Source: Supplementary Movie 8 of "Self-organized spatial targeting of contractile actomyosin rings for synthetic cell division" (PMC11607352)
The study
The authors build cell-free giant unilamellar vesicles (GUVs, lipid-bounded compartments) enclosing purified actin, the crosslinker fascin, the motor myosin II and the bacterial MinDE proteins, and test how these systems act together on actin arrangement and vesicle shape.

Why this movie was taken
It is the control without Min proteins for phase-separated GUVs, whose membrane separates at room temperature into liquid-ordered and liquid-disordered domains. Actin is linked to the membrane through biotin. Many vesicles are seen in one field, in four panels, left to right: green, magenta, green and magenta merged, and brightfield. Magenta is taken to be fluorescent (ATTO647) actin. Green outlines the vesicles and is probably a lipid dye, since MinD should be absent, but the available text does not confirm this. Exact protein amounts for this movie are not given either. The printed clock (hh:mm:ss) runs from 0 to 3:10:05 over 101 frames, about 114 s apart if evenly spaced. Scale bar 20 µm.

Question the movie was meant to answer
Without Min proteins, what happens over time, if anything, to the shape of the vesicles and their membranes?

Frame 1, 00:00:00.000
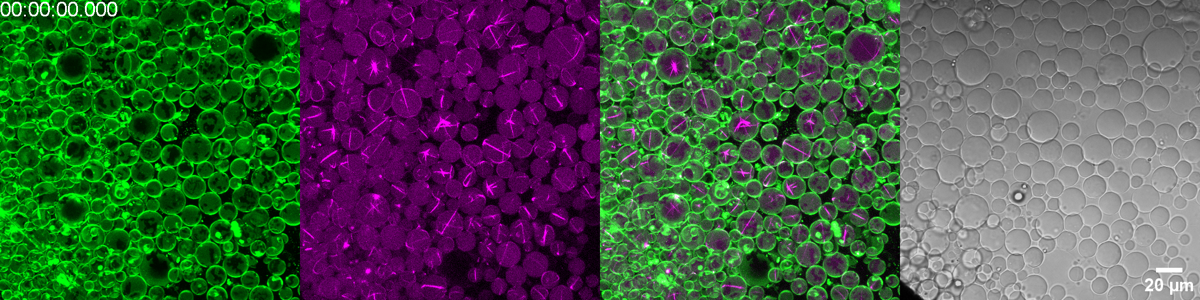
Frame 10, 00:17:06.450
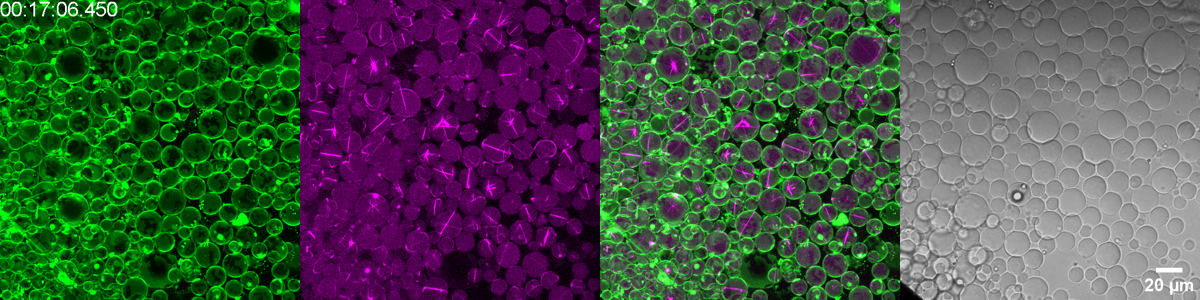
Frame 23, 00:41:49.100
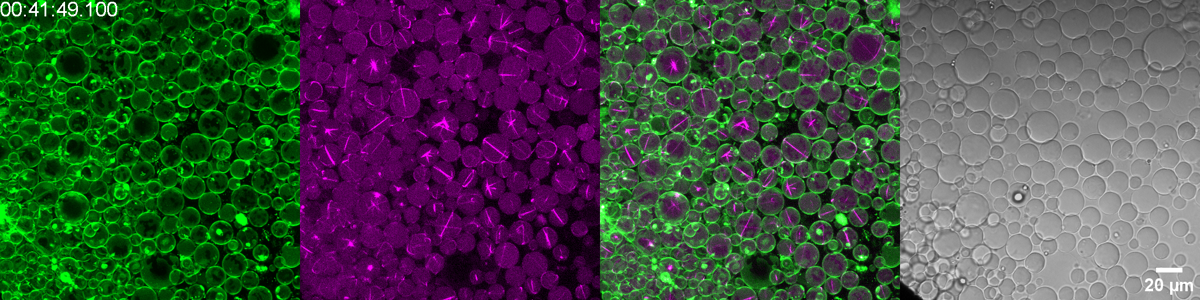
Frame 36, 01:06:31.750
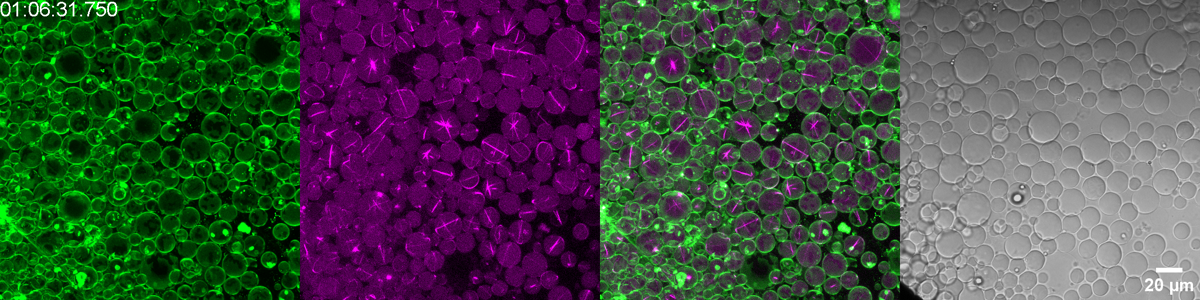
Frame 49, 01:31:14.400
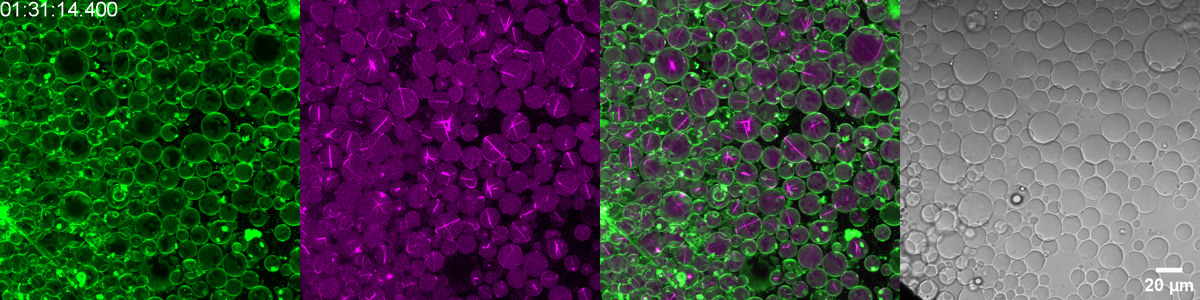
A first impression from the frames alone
Straight dark membrane lines may be imprints of actin bundles on the lipid phase pattern. Seen: thin, straight, sometimes crossing dark lines appear in the membrane channel, persist or recur for three hours and change orientation. The notes record a multi-armed actin cluster in the vesicle with the V-shaped mark. Established: line tension normally rounds free liquid domains, so long straight lines are unexpected. Inference: biotin-linked stiff bundles touching the membrane may locally gather ordered lipid or exclude the dye, so that the bundle shapes the domain. The notes propose pinning by actin but not a line-by-line template.

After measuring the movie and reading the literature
One thin membrane stripe parallels an actin bundle
In one crowded vesicle the so-called dark lines are gaps beside a thin bright strip, probably fluid-phase membrane, that lies roughly parallel to an actin bundle for much of three hours, but across the field such matches are barely commoner than chance.

The claim that bundles stamp dark lines on the lipid pattern is not supported. Three tests it needs cannot be run: contact in depth, because the movie shows projections; bundles without biotin; and a single-phase vesicle with lipid dye. Two could be run, and neither supports it clearly.

What is seen is one vesicle. A thin bright strip crosses a dark patch, and the reader's dark lines are the patch on either side. Supplementary Fig. 6 shows the same field and names the dye as ATTO488-DOPE; Fig. 4 draws the Ld phase as bright and biotin-carrying. The strip is thus probably Ld membrane, the opposite of the proposed ordered-lipid imprint. A faint straight bundle is within 12° of it in 78 of 101 frames, though in a second scan agreement fell to 0.33 in the last window. The strip lies up to 1.5 µm beside the bundle early and on it later; local channel registration failed, so this offset means little.

Do they move together? Raw sideways positions correlate at about 0.5, but both were measured along one hand-set vesicle path. After removing vesicle motion the correlation is -0.21 in frames 11-53 and 0.49 in frames 54-101, with noisy centres. Angles covary only in the later half. The evidence for coupling is mixed.

Is it general? The same measurement that detects the target was applied to 543 other bundle windows. Agreement was 0.21 against 0.16 for rotated controls; among 175 with similar green contrast, 10 reached two-thirds against 5.4 expected. Of three vesicles with straight green lines that I inspected closely, one has a parallel bundle; one has no actin above noise and one has actin nearly perpendicular. Overlapping edges or chance can produce such lines. Bleed-through is unlikely. Movie 7 cannot help, because its green is MinD.

The source paper places bundles at Ld/Lo boundaries with MinDE and says they cross both phases; for this control it claims only round vesicles. The nearest published result already covers the mechanism that would make a bright strip: actin pinned through DOPE-biotin gathers Ld channels along its fibres on supported bilayers, and an Lo-preferring anchor inverts this. What is left as new is, at most, one bundle in one free-standing vesicle. I give 30% that the bundle positions the strip, 35% to chance, 30% to overlapping edges, and 5% to the reader's dark imprint. A z-resolved two-colour stack with and without biotin would decide.

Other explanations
1) Chance closeness of a domain strip and a bundle (about 35%). FOR: field agreement 0.21 against 0.16 rotated; 10 against 5.4 target-like windows; earlier rim-free set of 33 detections in 13 positions: bright rank 0.55±0.07, dark 0.63±0.08. AGAINST: persistence here for most of the movie.
2) Overlapping vesicle edges or facets in a packed, projected field (about 30%). FOR: vesicle at (46,194) has a straight bright line (contrast 27-50) with actin only 1.8-3.8, at noise (1.7-7.2); vesicle at (55,247) has faint stripes (30-55° in 6 of 7 frames) nearly perpendicular to actin (140-145°) and parallel to an external streak. So of 3 vesicles with straight green lines inspected closely, 1 has a parallel bundle. AGAINST: late motion-corrected co-shift.
3) Bleed-through (<5%). AGAINST: brightest actin gives green 1.0±1.8; a bundle of contrast 16-29 gives green at most 0.2.

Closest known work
Nearest: PMC3957580 (Honigmann 2014, opened). DOPE-biotin-pinned actin gives Ld channels along fibres in DOPC/DPPC/cholesterol supported bilayers (PCC 0.55); an Lo-preferring anchor inverts them. Same: Ld anchor, Ld marker, Ld along actin. Left as new, if real: one bundle in one free-standing vesicle.
PMC5429089 (Vogel 2017, opened): actomyosin moves, reshapes and splits domains on supported bilayers and monolayers; Lo-preferring anchor on bilayers; no single-bundle template.
PMC12499385 (opened in passages): branched actin and lipid domains with GUVs; different network.
PMC10214452 (opening only): DNA line-actants at domain interfaces.
PMC11607352 (source, opened in passages): bundles at Ld/Lo boundaries with MinDE.

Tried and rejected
Unrestricted line fit: rim-dominated, 45° difference. Skeleton population test gave apparent z about 2.7, but on-line curvature was near that of random directions at the same pixels, so the shifted null was inflated by rims. Segment test without rim exclusion gave bright rank 0.63±0.03, dark 0.58; top hits had rim-like contrast. Rim-free test was underpowered and did not include the target, so I reran it with the target as positive control and unmerged with rotated nulls. Two strongest other windows, both near (76,146), agreed 1.0 and 0.89 in frames 9 and 25; seen only as numbers, not inspected. The shared hand-set path that inflated the position correlations was found on review and tested.

